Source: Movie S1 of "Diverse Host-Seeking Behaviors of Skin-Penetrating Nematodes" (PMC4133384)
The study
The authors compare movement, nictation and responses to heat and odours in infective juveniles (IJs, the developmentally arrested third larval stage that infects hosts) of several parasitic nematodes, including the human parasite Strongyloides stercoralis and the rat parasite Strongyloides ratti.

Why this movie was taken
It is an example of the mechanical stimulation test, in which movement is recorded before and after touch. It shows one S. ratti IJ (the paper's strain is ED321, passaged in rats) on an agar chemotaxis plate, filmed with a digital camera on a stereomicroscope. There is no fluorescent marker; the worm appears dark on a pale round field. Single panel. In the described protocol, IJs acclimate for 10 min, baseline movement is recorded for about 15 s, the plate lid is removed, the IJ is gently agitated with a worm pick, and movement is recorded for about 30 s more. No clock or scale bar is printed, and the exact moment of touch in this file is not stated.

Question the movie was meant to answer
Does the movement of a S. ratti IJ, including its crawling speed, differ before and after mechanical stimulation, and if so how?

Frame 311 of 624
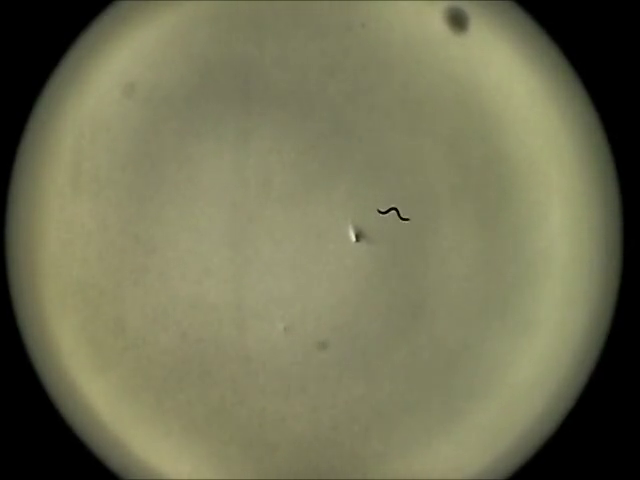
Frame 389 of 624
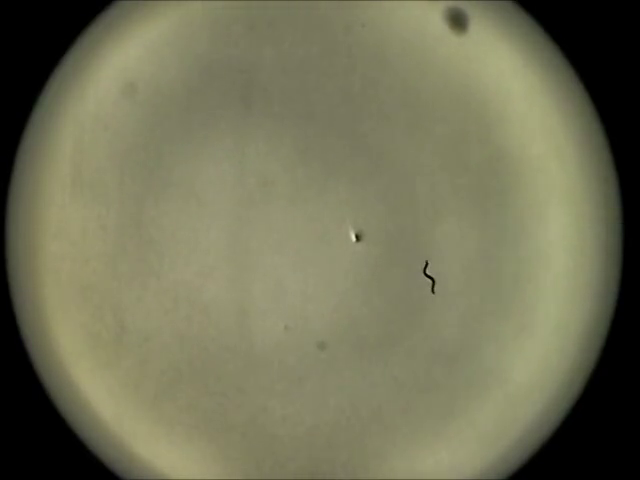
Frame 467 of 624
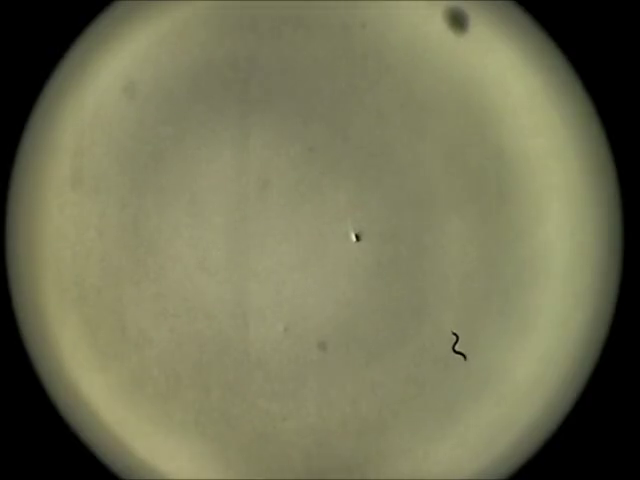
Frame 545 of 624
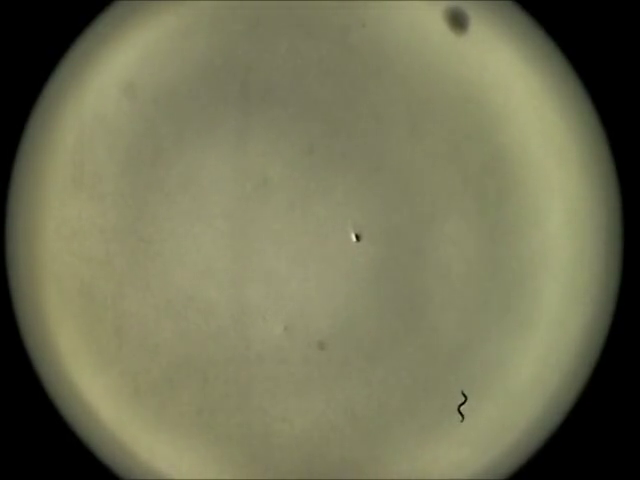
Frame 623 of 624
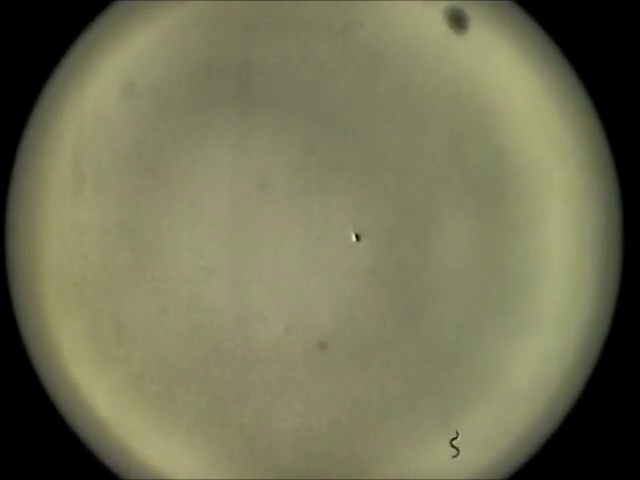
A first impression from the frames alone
Post-touch fast crawling is a long transient that winds down gradually, not a fixed new speed. Seen: equal 78-frame stretches carry the larva about 2, 2, a little over 1.5 and then about 1 body length, against about 0.75 at baseline. The same end leads and no pause or reversal is visible. The side-to-side cycle lengthens from about 20 frames to 30-40. Known: C. elegans shows arousal after mechanical stimulation that outlasts the stimulus. Inference: a decaying internal motor state explains the smooth decline better than a brief escape reflex. A single 'speed after touch' value would then depend on the measuring window, which affects comparisons between species.

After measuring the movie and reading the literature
Touched parasite larva sprints, then slows again
In this one film, a rat threadworm larva crawled about three times faster after being touched and then slowed towards, but perhaps not fully to, its earlier speed within about 13 seconds; the paper already says that species differ in how quickly they return to their usual speed.

One infective larva of the rat parasite Strongyloides ratti was touched with a pick and filmed crawling away. The first reader saw its fast crawl wind down and proposed a decaying arousal state, warning that a single 'speed after touch' depends on when it is measured.

The tests that a causal or arousal claim needs come first, because they are missing: sham and lid-removal controls, a repeat touch, and more S. ratti larvae. None can be run on these files. Everything below is one of one larvae.

The slowing is real. The larva averaged 0.12-0.28 body lengths per second before touch, about 0.77 from frame 259 to 467, then 0.61 and 0.37. Displacements match the first reader's. Constant body length, still landmarks and unbroken frame cadence after touch argue against playback, drift or magnification.

Three limits emerged. First, the shape of the decline is unresolved. Smoothed data suggested a plateau then a fall, but unsmoothed blocks barely separate this from a steady decline, and at one block size they tie. Neither the first reader's 'smooth decay' nor a plateau can carry an argument about mechanism. Second, full return is not seen: most final blocks (0.43-0.49) remain above the untouched range of 0.03-0.36. Third, the untouched larva itself varied widely, so some of the fall may be ordinary fluctuation.

The slowing is mostly a slower wave: frequency fell from 1.46 to 0.97 per second while stride fell from 0.54 to 0.475 body lengths, though only two late cycles support this. A larger earlier turn did not slow the larva.

The touched S. stercoralis larva does not repeat it: after touch, constant speed fits best, in line with Fig S1D, where this species does not speed up.

The paper already has the main point. The Fig S1 legend says maximum speed was used because species differed in how quickly they returned to basal speed, and Methods limit analysis to five seconds after touch. The S. ratti trace in Fig S1C resembles my track and is probably this recording (matched by eye). It would end about two seconds before the slowing, so the wind-down is stated in general but not plotted. In C. elegans, prolonged speed increase after taps, lasting up to 120 s, is established as locomotor arousal.

That touch caused the rise is likely; relaxation from that fast state is the best account of the fall; arousal as its mechanism is untested. What is left as new is one larva's time course, of modest interest.

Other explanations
1. A brief escape run that simply ends (about 25%). For: flat speed for the first 5-7 s. Against: nothing decisive; not separable from arousal here.
2. Chance change of crawling speed producing the fall (about 15%). For: the untouched larva varied from 0.03 to 0.36 BL/s. Against: it never approached 0.75.
3. Fatigue (about 5%). Needs a second touch; untested.
4. Turning (about 3%). Heading shifts 25-30 degrees near the fall; an earlier turn of about 100 degrees left speed at 0.73-0.84 BL/s.
5. Lid removal, warming, light gradient or agar differences near the field edge (a few percent, not excluded; heat speeds this species, Fig 2B).
6. Playback, drift or magnification artefact: checked, not supported.

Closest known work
PMC4133384 (source, opened): same assay and species, probably same animal; says return to basal speed differs between species. Does not plot the slowing.
PMC6162336 (nearest outside paper, passages opened): in C. elegans, plate taps raise forward speed for up to 120 s; harsh touch and lifting with a wire pick also give a persistent rise; called locomotor arousal, dependent on FLP-20 and FRPR-3. Same: speed rise outlasting a mechanical stimulus. Differs: species, stage, duration, initial reversal.
Search results only, not opened: PMC13347130 (C. elegans speed rise persisting minutes after brief electric stimulus), PMC12831135, PMC4495980, PMC7100941, PMC12495621, PMC10676818. Searches for touched infective larvae showed nothing closer in titles and openings.
Left as new: only the one-animal time course and the frequency/stride split.

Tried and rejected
My earlier claim of a firm plateau-then-fall: withdrawn, since unsmoothed blocks do not separate it from steady decline. My earlier reading of a small rise and fall in S2: withdrawn, constant speed fits best after touch. My earlier statement that the larva is back at baseline: narrowed, final blocks are mostly above it. Also rejected: splice or playback change, magnification change, turning as sole cause, S4 as a control. One combined tracking run returned nothing and was redone. Which end leads before versus after touch was not judged, as tracking is lost under the pick.

